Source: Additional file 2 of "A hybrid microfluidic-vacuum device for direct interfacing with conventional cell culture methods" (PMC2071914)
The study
The authors build a PDMS device that is held by vacuum onto cells already growing in an ordinary culture plate, so that fluid channels can deliver defined solutions or gradients to them, and test it with live-cell assays.

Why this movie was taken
It is part of a real-time live/dead assay on mouse neural precursor cells (from E12.5 CD1 telencephalon, plated on poly-d-lysine and laminin). It shows the control region, where three parallel channels, each 200 µm wide and separated by 100 µm barriers, have not yet merged. Medium with propidium iodide (2 µg/ml) was supplied to all three reservoirs for 30 min beforehand; then medium with 50 mM hydrogen peroxide was put in the right reservoir only. Flow 0.3 µl/min. Red is propidium iodide, which does not enter cells with intact membranes and marks dead cells. Single fluorescence view; images every 1 min; printed clock 00:00 to 02:00, read as hours:minutes. No scale bar in the frames.

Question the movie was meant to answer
Does propidium iodide labelling change over time in each of the three channels, and if so where and when?

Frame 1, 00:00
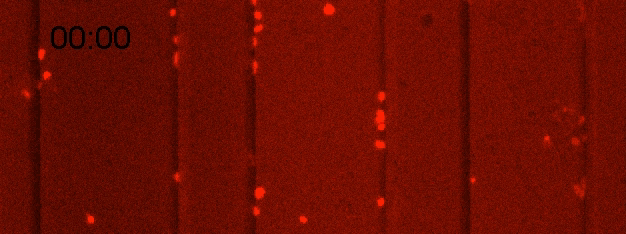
Neural precursor cells from the embryonic mouse telencephalon sit on poly-d-lysine and laminin in three separate channels, whose walls appear as dark lines. Most are alive and unlabelled, because an intact plasma membrane excludes propidium iodide; where they are dense, as in the right channel, they show only as faint shadows displacing the free dye. When the membrane fails, the dye enters, binds nucleic acid and fluoresces much more strongly, so each bright spot reports a permeable cell, mainly its nucleus. The diffuse signal between spots is probably free dye and background.

The experiment probes how oxidative injury becomes membrane failure. Peroxide crosses membranes readily; in other cells, millimolar doses overwhelm catalase and glutathione, and iron-driven radicals damage lipids, proteins and DNA while ATP falls. Permeability is therefore a late readout, and a lag is expected. Only the right channel receives peroxide, so the left and middle test whether flow, dye or imaging alone kills cells.

At the start, all three channels already contain some labelled cells. Most line the channel walls, especially those of the middle channel, probably because the device crushed or sheared cells there when it was sealed. Channel interiors hold only isolated dead cells. In the right channel, a few mostly dim profiles lie near the outer wall, while the rest is almost unlabelled, giving a low baseline for detecting new death.

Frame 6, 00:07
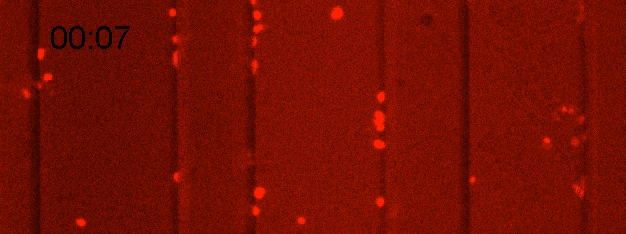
The neural precursors in the right channel's interior still keep their membranes closed to propidium iodide: seven minutes into the recording, no new labelled cell has appeared there. By the outer wall, however, a touching pair that was barely labelled at the start has roughly doubled its signal, while other dead cells change much less. A focus change would not single out this pair, so dye is probably loading slowly into two cells that were already leaky. Damage during sealing or very early peroxide injury could have opened them; the dye cannot separate these. A phase-contrast recording of the same field shows the interior cells still spread at this time. The left and middle channels gain no clear new dead cells, so flow and imaging are not causing obvious rapid death.

A few already dead cells inside the channels move, while most along the walls stay fixed. One in the left channel and one in the middle shift gradually by about 14 µm, judged from channel width, in opposite directions across the channels. Neither a uniform image shift nor simple downstream transport fits. Dead cells cannot crawl, and in phase contrast both bodies sit against motile live cells, which are probably dragging them.

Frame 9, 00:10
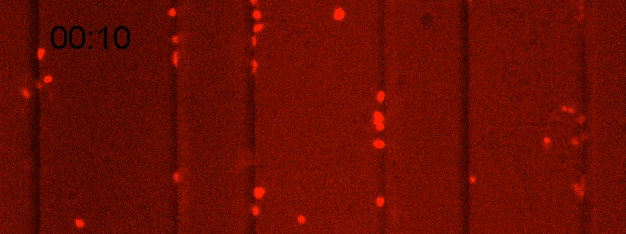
The neural precursors in the right channel's interior still hold their membranes closed to propidium iodide at ten minutes: no new labelled nucleus appears. The pair by the outer wall that loaded dye in the first minutes keeps its gain, and no other cell there joins it. Because the dye reports only the final barrier failure, peroxide could already be oxidising lipids and draining antioxidant reserves unseen. Phase contrast of the same field shows most of these cells still spread, with little sign yet of contraction. The left and middle channels also gain no labelled cells, so short-term flow and illumination remain well tolerated.

A few dead cells inside the left and middle channels keep shifting by only about 2–4 µm, roughly 1 µm per minute, and not all in the same direction, while most wall-associated dead cells stay put. That still fits passive dragging by live neighbours, but such small steps cannot exclude loose attachment in the flow.

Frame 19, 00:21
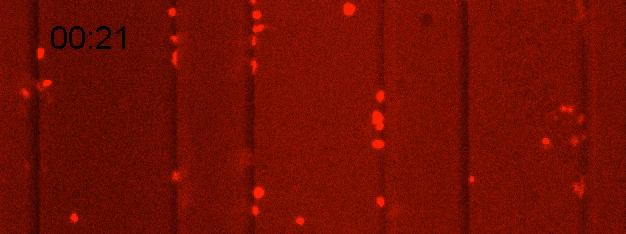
The neural precursors in the right channel are now reacting to peroxide while still excluding propidium iodide. No new interior nucleus is labelled at 21 minutes, but phase contrast of the same field shows spread, spindle-shaped cells in this channel pulling in their processes and rounding from roughly 12 minutes, while cells in the other two channels keep spreading and crawling. Oxidative loss of adhesion or of ATP-dependent cytoskeletal control would do this well before the membrane breaks. The leaky pair by the outer wall gains about another quarter in signal, so dye is still entering it. The left and middle channels gain no dead cells.

The motion of a few dead cells argues better for living neighbours. In the middle channel, one travels about 17 µm toward the right-hand wall, while another low in the same channel barely moves. In the left channel, one drifts a few micrometres inward, then reverses and goes about 10 µm the other way, as a wall-side cell slips about 6 µm in the opposite sense along the channel. Steady flow would not readily produce reversals or opposing paths, and phase contrast shows live, motile cells touching these corpses, so tugging is probable.

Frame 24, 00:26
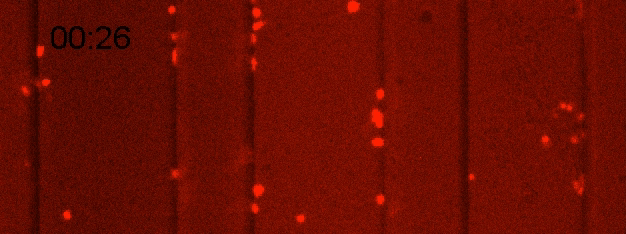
The neural precursors in the right channel still hold their membranes closed to propidium iodide at 26 minutes, and no new nucleus appears in the interior. Phase contrast of the same field shows them contracting further, with thinner and fewer processes, so injury is under way but short of membrane rupture. The leaky pair near the outer wall gains only a little more signal and is levelling off at nearly three times its starting level, as expected when its nucleic acid nears saturation or the display limit is reached. The left and middle channels gain no dead cells, so the control conditions remain well tolerated.

The isolated dead cell in the left channel travels about 10 µm toward the outer wall, starting near 1 µm per minute and then roughly tripling its pace. The upper one in the middle channel moves about 6 µm toward the right-hand wall, while the lower one barely moves once the whole field's shift is discounted. Such opposite, uneven paths again suggest pulling by the live precursors beside them, although variable attachment and local flow remain possible.

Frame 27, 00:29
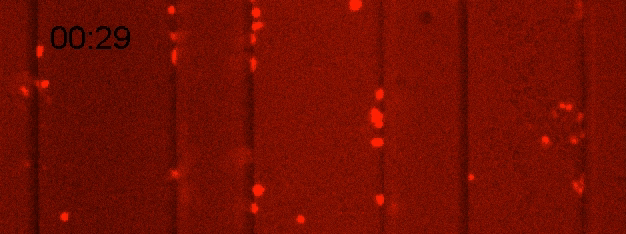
The neural precursors in the right channel still exclude propidium iodide at 29 minutes. No new labelled nucleus appears in the interior, and the leaky pair near the outer wall now only flickers in brightness, having stopped loading dye. Phase contrast of the same field shows this channel's cells continuing to round, so peroxide has reached them; antioxidant buffering or damage still short of rupture explains the closed membranes better than absent exposure. The left and middle channels again gain no dead cells, so the control conditions remain well tolerated.

The isolated dead cell in the left channel pauses for about two minutes, then moves roughly 3 µm toward the outer wall and along the channel. The upper one in the middle channel creeps about 4 µm, toward its right-hand wall and in the opposite direction along the channel, while the lower one stays put. This stop-and-go movement again fits intermittent tugging by live neighbours, though steps this small cannot rule out loose attachment in the flow.

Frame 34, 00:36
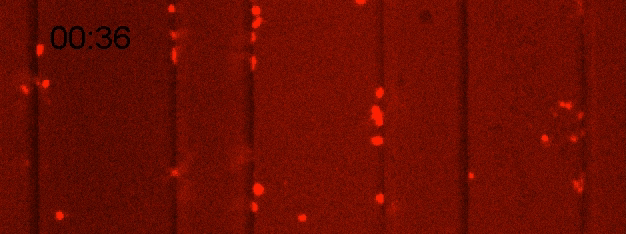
The neural precursors in the right channel still keep their membranes closed to propidium iodide at 36 minutes. Its interior gains no labelled nucleus, and the dead cells near the outer wall hold steady. Phase contrast of the same field shows most of this channel's cells contracted into rounded shapes and nearly motionless, while cells in the other channels crawl and change shape freely. Peroxide injury is therefore present but remains short of membrane failure. The left and middle channels gain no dead cells.

The isolated dead cell in the left channel barely moves for two minutes, steps about 4 µm toward the outer wall by 33 minutes, then creeps about 2–3 µm further. The upper one in the middle channel moves roughly 8 µm, mainly toward its right-hand wall, and is now leaving the field, so losing it will not mean it lysed. The lower one shifts only 2–3 µm. These uneven, opposing paths still fit tugging by the live cells beside them, without proving it.

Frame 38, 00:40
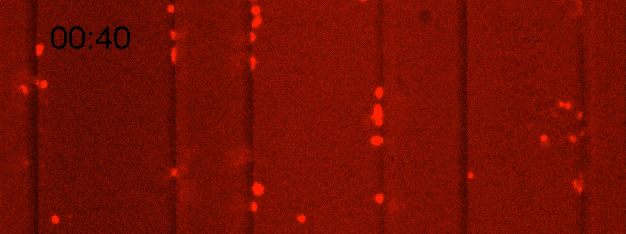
The neural precursors in the right channel still exclude propidium iodide at 40 minutes. No new labelled nucleus appears in the interior, and the dead cells by the outer wall keep their number, with only small changes in sharpness. Their neighbours have already rounded in phase contrast of the same field, so shape loss has preceded membrane failure here. The left and middle channels gain no labelled nuclei, so dye, flow and illumination alone are not causing visible membrane failure inside them. Beneath both barriers between channels, a blurred propidium iodide haze has slowly grown since the start; because one barrier touches no peroxide channel, this is probably dye seeping under the seal or squeezed material out of focus.

The isolated dead cell in the left channel holds nearly still for two minutes, jumps about 5 µm toward the outer wall by 39 minutes, then stops again. A wall-side dead cell in that channel also slips about 2–3 µm closer to the wall, while the one above it stays fixed. In the middle channel, the upper cell creeps about 5 µm the opposite way and has almost left the field; the lower one stays put. This again suggests intermittent tugging by live cells, with uneven attachment a possible contributor.

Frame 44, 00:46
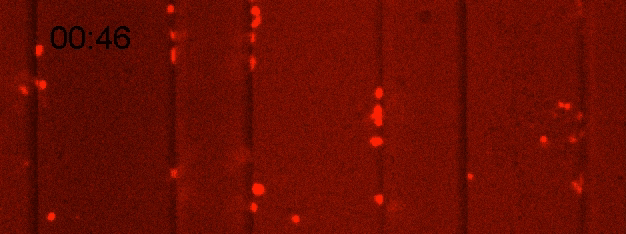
The neural precursors in the right channel still exclude propidium iodide at 46 minutes: no new nucleus is labelled in the interior. Intact cells show here as fine dark mottling, because they displace free dye. These shadows were present from the start and are no stronger now than ten minutes ago, but their outlines have changed from partly elongated to mostly round. The dense lower part of the middle channel shows similar shadows, so mottling itself marks cells, not injury. Phase contrast of the same field confirms that the right channel's cells have rounded and almost stopped moving, while control cells stay spread and motile. Loss of adhesion and shape thus precedes membrane rupture.

The control channels gain no dead cells. The left one's isolated corpse moves about 7–8 µm toward the outer wall, while the middle's lower corpse, almost still for three minutes, then moves about 7 µm the same way. Tugging by live neighbours remains plausible. The middle's upper corpse has left the field.

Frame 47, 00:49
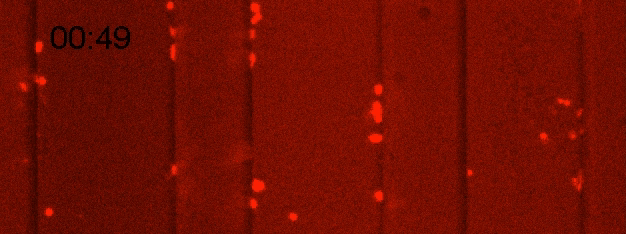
The neural precursors in the right channel keep excluding propidium iodide at 49 minutes: no new nucleus is labelled, and the dead cells by the outer wall keep their number and brightness. Their shadows against the free dye persist unchanged, as expected for intact, rounded cells. In phase contrast of the same field they now hardly move, so peroxide has halted motility before the membranes fail. Such arrest would fit falling ATP or a damaged cytoskeleton, but nothing here measures either.

The left and middle channels gain no dead cells, and their live cells keep crawling. With the whole field's small shift discounted, the isolated corpses in these channels each creep about 3–4 µm, roughly 1 µm per minute, toward the left-hand wall of their own channel, while wall-associated corpses stay fixed. This shared direction is weaker evidence for tugging by live neighbours than the earlier opposing paths.

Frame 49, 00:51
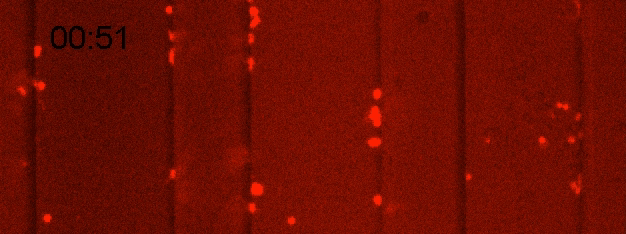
A neural precursor in the right channel may now be losing its membrane barrier, the first candidate for new death in that channel's interior. At 51 minutes a small, dim propidium iodide spot appears roughly 35 µm from the inner wall, where nothing was labelled at 49 or 50 minutes. Dye entering through a newly leaky membrane and starting to bind nucleic acid would look like this, and brightening in place would confirm it. With only one frame, a drifting corpse or labelled fragment settling there remains possible.

Phase contrast of the same field shows a clump of rounded cells at this spot, and cells in this channel began contracting roughly 40 minutes ago. If this is a rupture, membrane failure comes long after the first shape change, which would suit peroxide injury building up until the cell can no longer maintain its barrier.

The left and middle channels gain no dead cells, and their isolated corpses move no more than about 3 µm once the whole field's shift is discounted.

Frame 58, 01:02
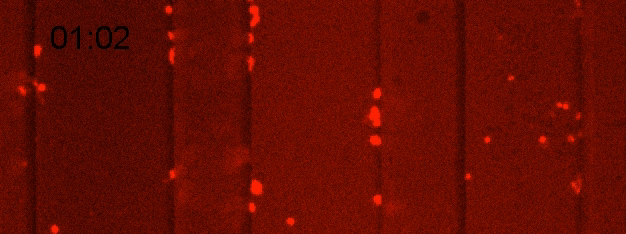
Neural precursors in the right channel are now dying: the candidate seen at 51 minutes brightens within about two minutes and stays where it appeared. That confirms propidium iodide entering a newly leaky cell and binding its nucleic acid, and makes a drifting fragment unlikely. A second nucleus becomes labelled by 60 minutes, roughly 75 µm from the inner wall, and is brighter in place two minutes later. A faint spot above it, visible from about 57 minutes and slowly rising, may be a third, filling through a smaller leak. Staggered, scattered failures suit cells exhausting their antioxidant and ATP reserves at different times. All three lie among cells that phase contrast of the same field shows rounded well beforehand.

The left and middle channels gain no dead cells, so the deaths track peroxide. The left corpse moves about 7 µm outward, then turns back inward about 19 µm by 62 minutes, while the middle one barely moves. That reversal again favours tugging by live neighbours.

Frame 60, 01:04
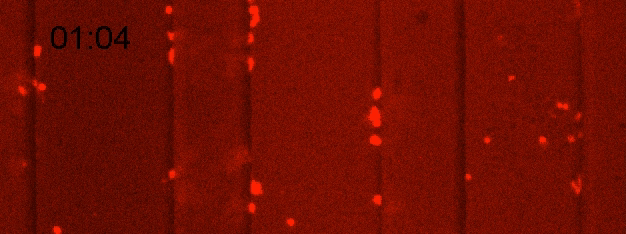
The neural precursors in the right channel keep dying one at a time: no further nucleus newly appears in these two minutes. The nucleus first labelled at about 60 minutes stays in place and bright, so propidium iodide is being retained on nucleic acid in a fixed, permeable cell, as expected for lasting rather than transient leakage. The faint spot above it also stays put and is edging upward, now a little under half as bright as its ruptured neighbour. The first cell to die filled within about two minutes, so this one is probably leaking slowly through a partly failed membrane. The shadows of unlabelled, rounded cells remain, so most have yet to rupture.

The left and middle channels gain no dead cells. The left corpse continues inward by about 4 µm, mostly in the first minute, while the middle one stays still, again consistent with local tugging.

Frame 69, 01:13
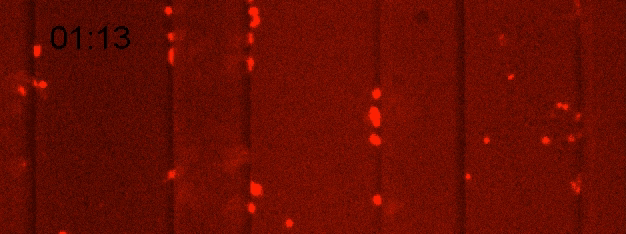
The neural precursors in the right channel pause in their dying: over nine minutes, no further nucleus newly appears. The two cells that had clearly ruptured stay bright, so their membranes have not resealed in a way that clears the bound dye. The faint spot above the second gains slightly through frame-to-frame fluctuation and is now about half as bright, which still fits slow dye entry through a partial leak. Shadows of unlabelled cells remain, so most still hold their membranes, which suits cells with unequal antioxidant and repair capacity.

The second ruptured nucleus shifts about 5 µm along the channel by 71 minutes, then returns, and an older corpse nearer the outer wall creeps about 5 µm outward. Phase contrast of the same field shows live cells here hardly crawling, so contracting or loosening neighbours are likelier than active dragging.

The left and middle channels gain no dead cells. One wall-side corpse in the left channel moves about 3 µm toward the wall and back while its neighbour stays fixed. The isolated corpse travels about 8 µm inward while leaving the field, so its loss will not mean lysis.

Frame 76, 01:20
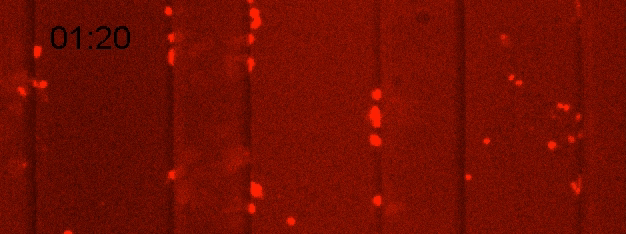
Another neural precursor in the right channel loses its membrane barrier, ending the pause in peroxide-linked death. A nucleus about 14 µm from the second ruptured cell takes up propidium iodide, faint at 74 minutes and bright by 75, then stays in place. The older nucleus keeps its position and brightness, so this is probably a neighbouring cell rather than a fragment. It fails about 14 minutes after its neighbour, perhaps because touching or sister cells share similar reserves; leaked contents could also contribute, but one pair cannot show spreading injury.

The faint spot above them keeps filling and is now about two thirds as bright as the pair, so it too marks a dying cell, one whose barrier fails over tens of minutes rather than two. An older corpse near the outer wall moves about 11 µm outward and along the channel, mostly by 77 minutes, while nearby corpses stay fixed. Rounding, retracting neighbours or loosened attachment could do this.

The left and middle channels gain no dead cells, so new death still tracks peroxide.

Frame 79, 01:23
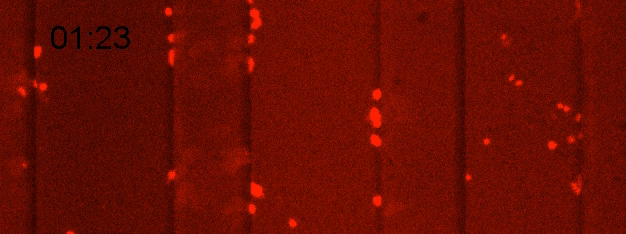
The neural precursors in the right channel show no newly labelled nucleus between 80 and 83 minutes. The most recently ruptured pair and the first cell to die stay bright in place, so bound propidium iodide marks lasting leakage. The spot above the pair, once faint, keeps brightening and now counts as a fourth new death, reached by slow filling. Rupture remains sporadic, probably because most cells can still contain the oxidative damage or have received less effective peroxide; the dye cannot tell which.

The left and middle channels gain no dead cells. At the left channel's outer wall, a corpse creeps about 3–4 µm along the channel, roughly 1 µm per minute, and separates from a fixed labelled neighbour. This reveals two bodies with unequal attachment, not a new death. The middle corpse moves a similar distance inward and the same way along its channel, so flow acting on loose cells could explain both as well as tugging by live neighbours.

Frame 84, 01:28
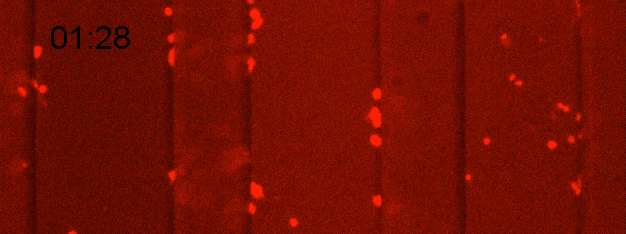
A fifth neural precursor in the right channel may now be losing its membrane barrier. At 88 minutes a small, faint propidium iodide spot appears where nothing was labelled a minute earlier, in the upper half of the channel, roughly 50–60 µm from both the outer wall and the older, slowly filling cell. Other cells that died here also looked dim when first labelled, so this could be dye just reaching nucleic acid. Brightening in place would confirm it; a partial leak that stalls or settling debris would not fill. Its isolation would suit cells failing independently rather than injury spreading from the ruptured pair. The slowly filling cell is now almost as bright as the earlier three, about half an hour after it was first visible.

The left and middle channels gain no dead cells. The corpse at the left channel's outer wall creeps about 3 µm further along the channel, slower than before, while its neighbours stay fixed, and the middle corpse shifts only 2–3 µm. Loose attachment in flow or weak tugging could explain both.

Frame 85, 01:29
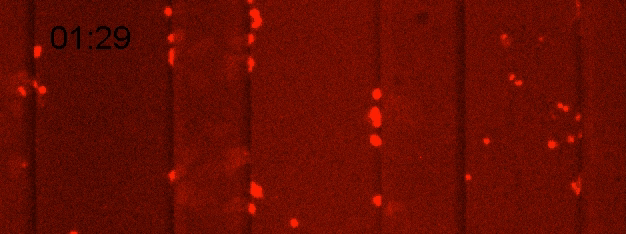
The fifth neural precursor in the right channel now looks genuinely ruptured: the faint spot first seen at 88 minutes becomes brighter and larger in the same place a minute later. The rest of the field does not brighten with it, so more propidium iodide is probably entering through a failed membrane and binding nucleic acid. That weakens the settling-debris explanation, though the signal is still dimmer than in the earlier new deaths, and further filling would settle it. This rise resembles the quick ruptures before it, unlike the cell in the same upper region that took about half an hour to fill, so barrier failure is abrupt in some cells and gradual in others. The cell lies apart from the ruptured pair, which suits independent failure.

The four earlier deaths stay bright. The left and middle channels gain no dead cells, and their corpses barely move, so new death still tracks peroxide.

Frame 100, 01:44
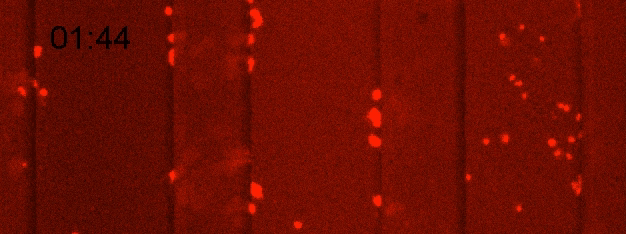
Peroxide injury in the right channel now passes from sporadic to accelerating death: about six more neural precursors lose their membrane barrier in 15 minutes, against five in the preceding 38. Propidium iodide enters one cell near the first casualty by 94 minutes, another in the upper channel by 97, one beside an older corpse by 99, and three more by 101; all then brighten in place. A seventh, faint spot at 104 minutes is only a candidate. The fifth cell is now compact and bright, confirming its rupture.

Probably many cells with similar reserves are reaching their limit together. Several fail within 15–30 µm of labelled cells, so local spread or shared lineage is possible, but an isolated death low in the channel shows proximity is not required. The cell at 94 minutes fills over five minutes or more, again slower than the abrupt ruptures. Most new deaths lie in the lower half, although shadows and phase contrast show rounded cells throughout the channel, so rounding does not predict which cell ruptures first.

The left and middle channels gain no dead cells.

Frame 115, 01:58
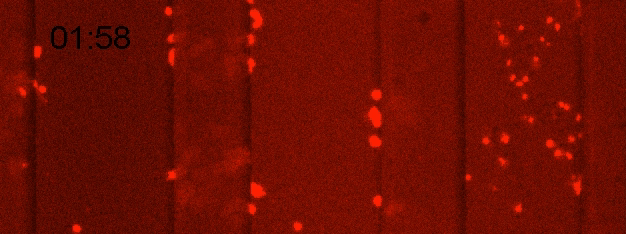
Peroxide keeps killing neural precursors in the right channel at a high rate: about seven more clearly lose their membrane barrier in 14 minutes, much like the six in the previous interval. The candidate at 104 minutes slowly fills, confirming rupture. Propidium iodide then labels a close pair near the top, first faint at about 105–107 minutes and clear by 108 and 111, and four more cells that are faint at 110–113 minutes and clear by 113–116. A few fainter spots remain candidates.

This slow filling suggests that the barrier often fails gradually. One new nucleus lies about 11 µm from the earlier ruptured pair, but others are isolated, so local spread is possible but not needed beside a shared, delayed collapse of antioxidant and energy reserves. Most new deaths are now in the upper half, so the earlier lower bias did not mark a lasting gradient along the channel.

The left and middle channels show no clear new deaths; a corpse at the left channel's lower edge simply moves into view. Across nearly two hours, new death in channel interiors therefore tracks peroxide, starting near 51 minutes and surging after 90.

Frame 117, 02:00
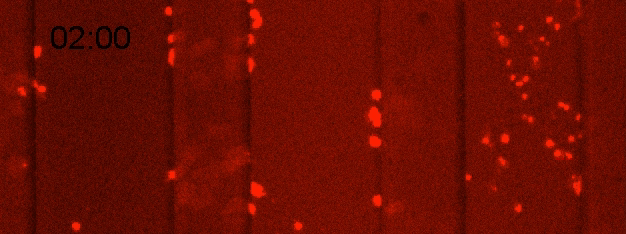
Peroxide's effect is still spreading through the right channel: no wholly new bright nucleus appears in these last two minutes, but dim spots keep filling. One beside a labelled nucleus in mid-channel strengthens clearly, and one near the top also brightens; with two steadier spots they are about half as bright as ruptured nuclei. Dye is probably entering newly leaky cells, so the wave of death shows no sign of ending. A faint signal beside another nucleus in the final frame is too brief to judge. Every nucleus labelled earlier keeps its dye, as expected once the membrane has failed for good.

The left and middle channels gain no dead cells. The corpse low in the left channel creeps about 3 µm further along it, while the middle one stays still.

Over two hours, newly labelled nuclei appear inside the channels only where peroxide was supplied: first near 51 minutes, then much faster after 90. Because phase contrast of the same field shows rounding from roughly 12 minutes, most of that delay probably reflects gradual exhaustion of the cells' defences rather than delivery time. The control channels show that dye, flow and imaging alone are not enough to kill. The fraction killed stays unknown, because live cells are unlabelled.

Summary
Neural precursors exclude propidium iodide while their membranes are intact. Once the membrane fails, dye enters and lights the nucleus, so each new fixed spot marks a late step in cell injury. At 00:00 the dead cells lay mostly along the channel walls, probably crushed or sheared as the device sealed. A barely labelled pair near the right channel's outer wall nearly tripled its signal by about 00:26, so it was leaking early. That channel's interior gained no deaths for about 50 minutes. Phase contrast of the same field shows its cells contracting from roughly 00:12 and rounded and nearly still by 00:40, while control cells kept crawling. Delivery therefore explains little of the lag; cells lost shape and motility well before their membranes failed.

The first interior precursor became permeable at 00:51, followed by others at about 01:00, 01:14 and 01:28, and one that filled slowly from about 00:57 to 01:27. About six more failed between 01:29 and 01:44, and about seven by 01:58. Labelled cells kept their dye, as expected for lasting rupture. Dark mottling in the right channel is the shadow of intact cells, present from the start and also seen in the dense part of the middle channel.

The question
Yes: labelling rises with time, but among the channel interiors only in the right, peroxide-fed one. It has no new nuclei at 00:29, one candidate at 00:51, four clear ones by 01:23 and about 18 by 02:00, with about four dimmer spots still filling, spread across the channel. The early outer-wall pair is not counted, because it was already labelled at the start. The left and middle channels keep essentially their starting dead cells; the differences come from corpses moving within or across the field edge, and one small speck wandering in the left channel stays dim. Diffuse haze grows only beneath the barriers.

The movie answers where and when clearly for this field. It does not give the fraction killed or the exact peroxide arrival time.

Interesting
1. Some interior corpses wander while most wall corpses stay fixed. One in the left channel moves nearly 60 µm outward by 00:51, then turns back. In phase contrast, the wandering corpses sit against crawling live cells, which probably drag them (fairly high confidence); loose attachment in flow may add to it. Stopping flow or blocking motility would test this.

2. Deaths are sporadic, then surge after about 01:29, some beside earlier casualties, and some cells fill in two minutes while one takes half an hour. Shared exhaustion of defences could explain the surge (moderate confidence); spread from dying neighbours is less certain. In other cells, oxidative necrosis involves sodium entry, swelling and blebbing before rupture (PMC3513597), which could make failure gradual. Peroxide, ATP and glutathione sensors, catalase, and a spatial test against live-cell positions would separate these.

3. Diffuse haze grows steadily beneath both barriers from the start, about fourfold in contrast by 02:00, including the one between the two peroxide-free channels. Dye may be seeping under the seal or labelling squeezed material out of focus (low confidence). Optical sections, an impermeant tracer and a cell-free device would distinguish these.

